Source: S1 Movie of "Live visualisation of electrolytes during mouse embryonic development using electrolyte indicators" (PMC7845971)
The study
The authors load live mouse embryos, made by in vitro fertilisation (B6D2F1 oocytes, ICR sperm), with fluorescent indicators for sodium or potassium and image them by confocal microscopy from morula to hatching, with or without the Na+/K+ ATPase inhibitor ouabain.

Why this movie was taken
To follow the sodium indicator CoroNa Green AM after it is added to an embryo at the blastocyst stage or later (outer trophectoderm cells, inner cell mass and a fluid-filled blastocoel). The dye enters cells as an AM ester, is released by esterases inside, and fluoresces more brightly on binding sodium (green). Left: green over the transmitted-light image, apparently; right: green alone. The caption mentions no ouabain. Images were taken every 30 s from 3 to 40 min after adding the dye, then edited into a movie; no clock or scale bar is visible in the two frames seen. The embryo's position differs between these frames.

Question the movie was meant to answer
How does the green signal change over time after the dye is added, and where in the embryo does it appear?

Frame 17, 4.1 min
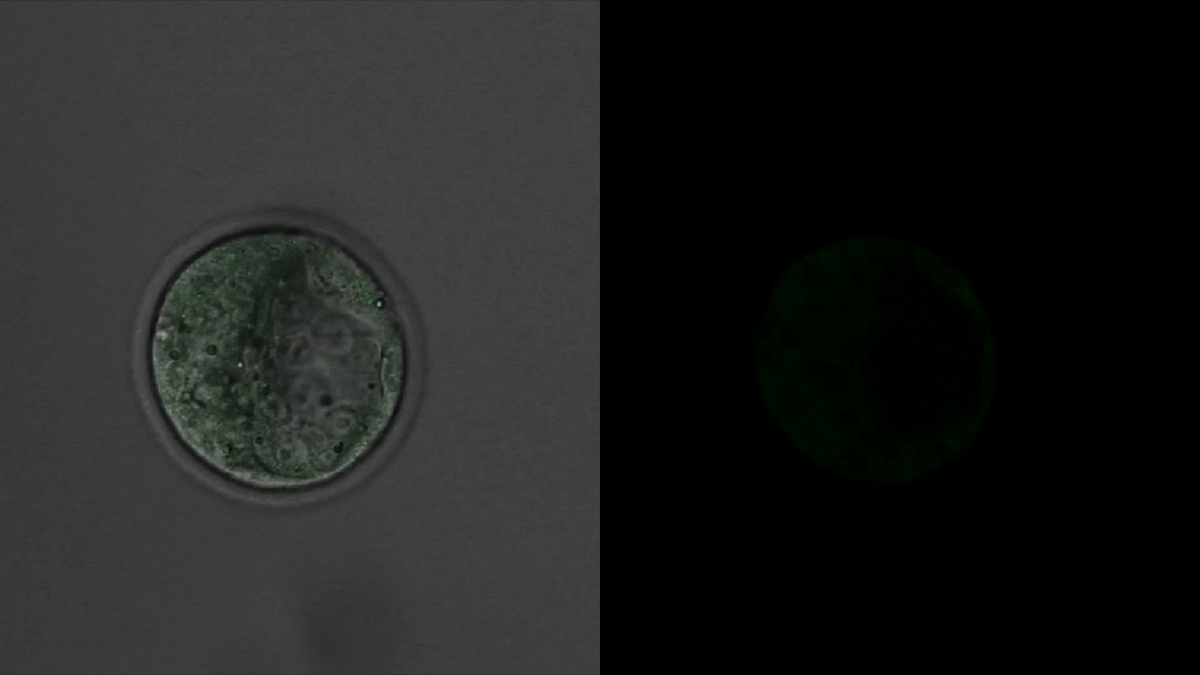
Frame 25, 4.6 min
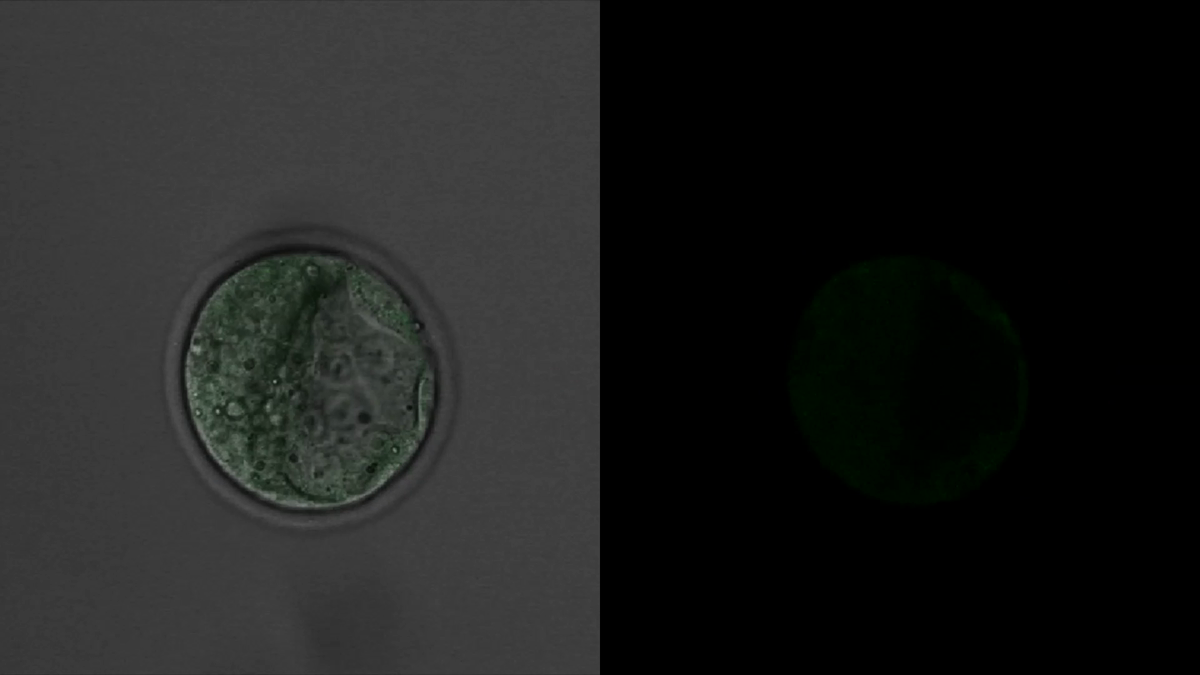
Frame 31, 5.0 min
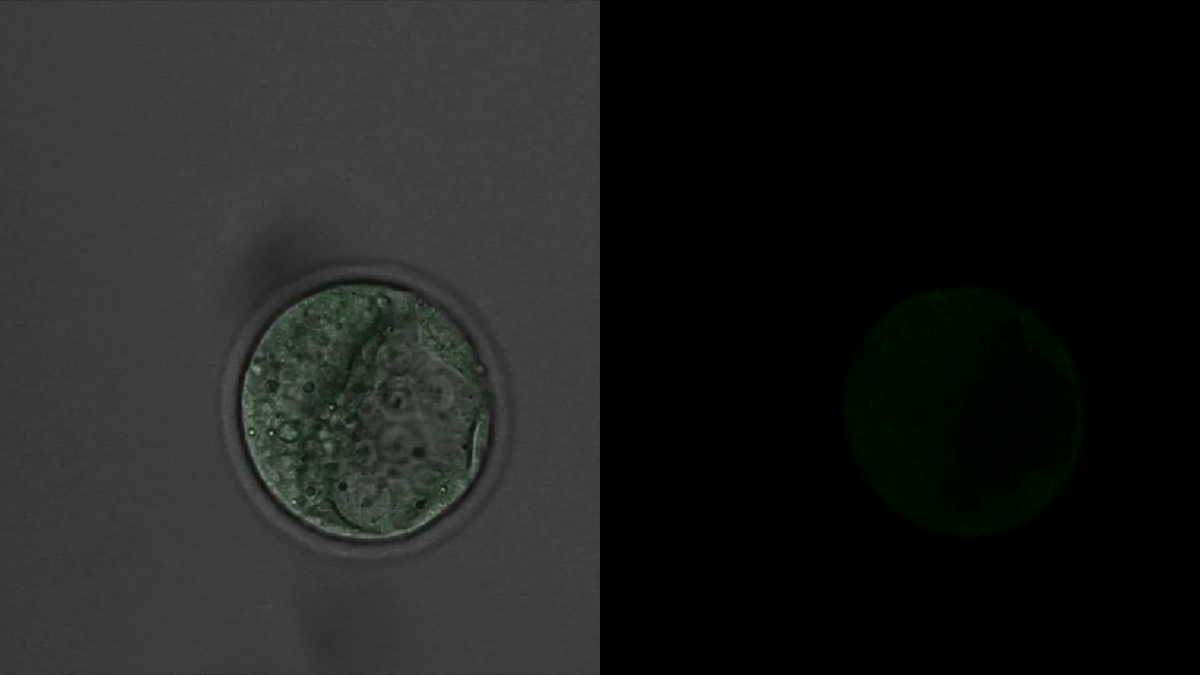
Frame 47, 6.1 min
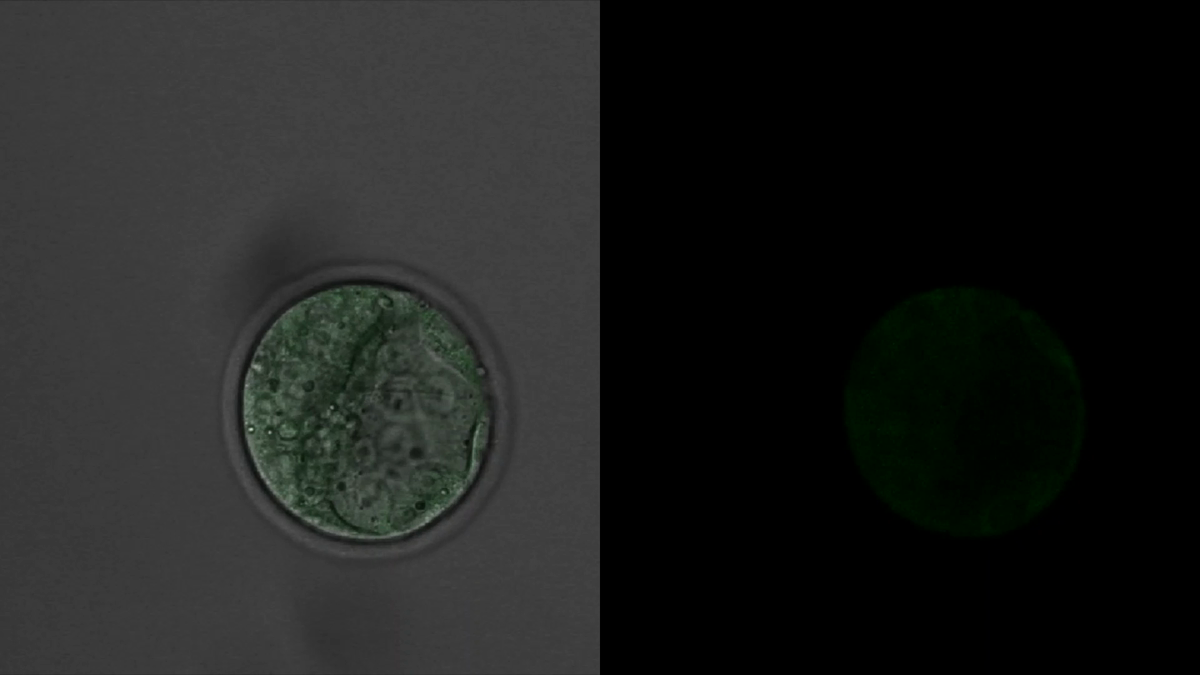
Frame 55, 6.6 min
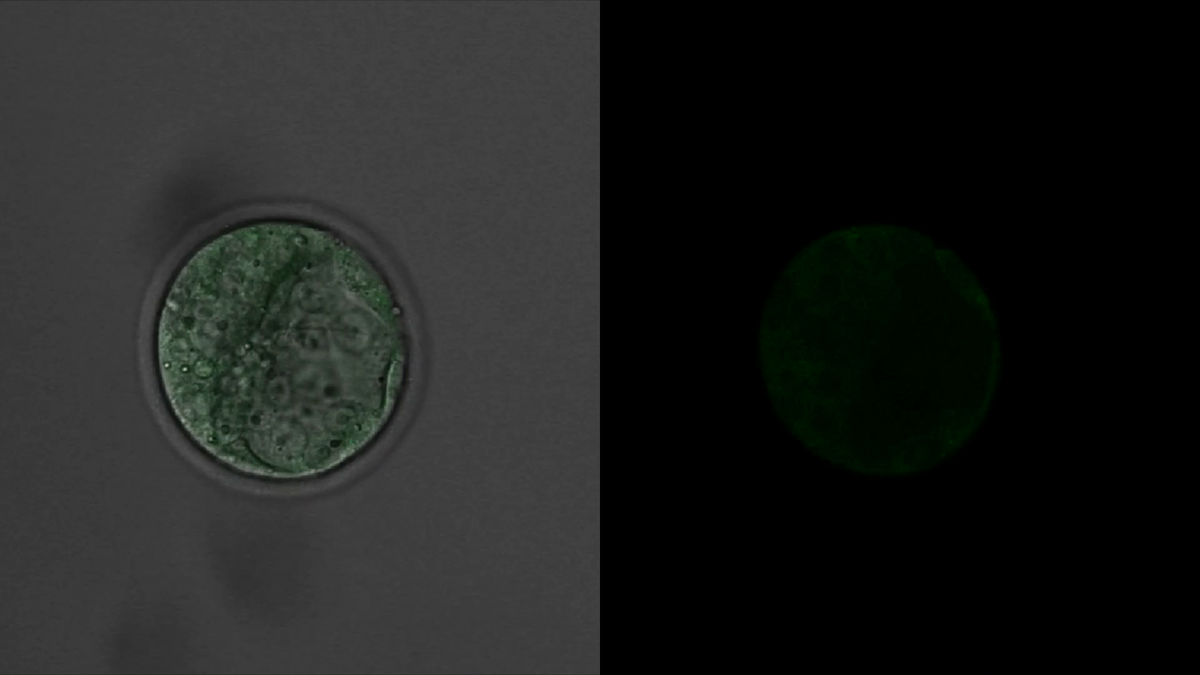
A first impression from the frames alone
CoroNa Green signal reverses from cells to cavity, and the cells dim while the cavity still brightens. Seen: signal is faintly present in the cells first, and the cavity lifts off black by about 4 min. The two match near 13 min and the cavity ends about three times brighter. The cells peak at about 15-16 min and then lose about a third. Known: an AM dye should be trapped in cells, although CoroNa Green is prone to leak. Inference: trophectoderm may export cleaved dye across its basolateral side into a sealed, sodium-rich lumen, so the movie may show vectorial transport of an organic anion as well as sodium. The alternatives are ester hydrolysis in blastocoel fluid, bleaching of the cells, or falling cytosolic sodium. Dye lost outward would be diluted in the medium, so the dark medium does not prove inward-only export.

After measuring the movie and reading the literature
Sodium dye leaves embryo cells, fills cavity
In one mouse blastocyst given a sodium dye, the cells light up first, but near 13 minutes the fluid cavity overtakes them and ends about three times brighter than the thick cell mass, which dims; the authors already report cells first, then a brighter cavity, and attribute it to dye leaving the cells.

The tests that would identify the mechanism (transport inhibition, a dye-amount-independent indicator, assay of cavity fluid, a laser-dose series) cannot be run on this movie, and the evidence is one embryo. Its cavity curve is fitted best by a model that ignores the cells, so even the cells being the source is inferred.

A blastocyst is a sealed sac: trophectoderm surrounds an inner cell mass and a sodium-rich cavity. CoroNa Green enters as an ester that should brighten cells. What is seen is a reversal. At 3.1-3.7 min only cells show; the cavity lifts off black at 4.1 min and matches the cells near 13 min. It then reaches about 49 grey levels, three times the cell mass, which peaks at 15.8 min and loses 34%. Region by region, 2 of 2 cavity regions rise to the end, 5 of 5 cell-mass regions dim by 14-54%, and 2 of 3 mural trophectoderm bands dim by 31-42%; the third loses 3%. Two earlier fixed trophectoderm boxes showed no such loss, but they sat partly off the embryo. The plane drifts throughout, and the section shrinks after 27 min. Before that, the cell-mass losses are only 11-27%. The direction is credible; the size is not.

What is untested is cause. Order of appearance and a late-brightening cleft within the cell mass suit dye escaping into enclosed fluid. The potassium dye leaves its cavity almost black, but low potassium there could explain that. Unidirectional constant-rate export fits badly (rms 6.9), exchange with return or loss fits better (1.5), and the cell-free saturating curve fits best (0.45), which also suits ester cleavage in the fluid. Because sodium brightens the dye, a threefold brighter cavity need not hold more dye.

The source paper already says most of this: outer cells first, then the blastocoel; dye 'excreted into the blastocoel'; a brighter cavity in Fig 1e; doubt about indicator concentration; CoroNa's leakiness; multidrug resistance protein. Its remaining figures and its supplement add no CoroNa time course. The follow-up changed to a ratiometric dye, citing leakage and expulsion, and CoroNa loss from cultured cells is published.

What is left is small: in this embryo, signal does not simply plateau after 20 min; the cavity gains another third while the cell mass falls. That cautions against reading a single late cell intensity as sodium alone. Vectorial transport stays possible, about 12%.

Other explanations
1. Active export across the trophectoderm basolateral side (first reader). About 0.13. For: order of filling; 2 of 3 TE bands dim 31-42%; the authors cite multidrug resistance protein. Against: unidirectional constant-rate export fits poorly (rms 6.9), though saturable or reversible transport is not excluded; brightness is confounded with sodium. No inhibitor test.
2. Ester reaches the cavity and is cleaved there. About 0.17. For: the cell-independent curve fits best. Against: onset lags the cells, although black clipping exaggerates that. No fluid assay.
3. Bleaching or focus drift causes the cell dimming. As contributor about 0.4, as explanation of the whole reversal <0.05. For: drift is measured. Against: the cavity brightens in the same scans, and 11-27% dimming precedes the change in section radius.
4. Falling cell sodium, about 0.1 as contributor; a single-wavelength dye cannot separate it from dye loss.
5. Display rescaling, <0.03: cells and cavity move in opposite directions with transmitted background steady at 65-67.

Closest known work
Nearest: PMC7845971 (source, opened in full): same order, end state, excretion idea and dye-amount caveat. Left as new: only the time course in one embryo, i.e. the crossing time and the cell dimming.
PMC12043133 (opened at passages): follow-up by citation of the source; says CoroNa is prone to leakage and single-wavelength indicators are expelled by multidrug-resistant proteins, hence SBFI; no CoroNa time course in passages read.
PMC5045488 (opened at passages): gradual CoroNa loss from cultured prostate cancer cells, most likely leakage; no sealed lumen.
PMC13607945 (opened at passages): another live marker that distinguishes the blastocoel; no export kinetics in passages read.
PMC3765700 (abstract opening only): Abcb4 efflux of dyes in zebrafish embryos; different species, no blastocoel.

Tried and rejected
Transmitted-light registration failed before about 7 min because of stage jumps; disc-centred ROIs were used. Fixed mural TE boxes were replaced by outline-following bands, which reversed my first impression that the TE does not dim. The first kinetic fits (one-way 6.0, exchange 2.4, cell-free 0.58) joined two ROI sets with a 2.7-level jump in the cell curve; refitted with one cell ROI (6.9, 1.5, 0.45), same ranking. Unidirectional constant-rate export rejected. Display rescaling and saturation rejected for the main movie. Total in-plane green still rose from 1.11 to 1.61 million between 13.3 and 40 min, so this is not simple redistribution of a fixed signal; brightness depends on sodium, so it is not a mass balance. Searches found no direct test of dye export into a mouse blastocoel.

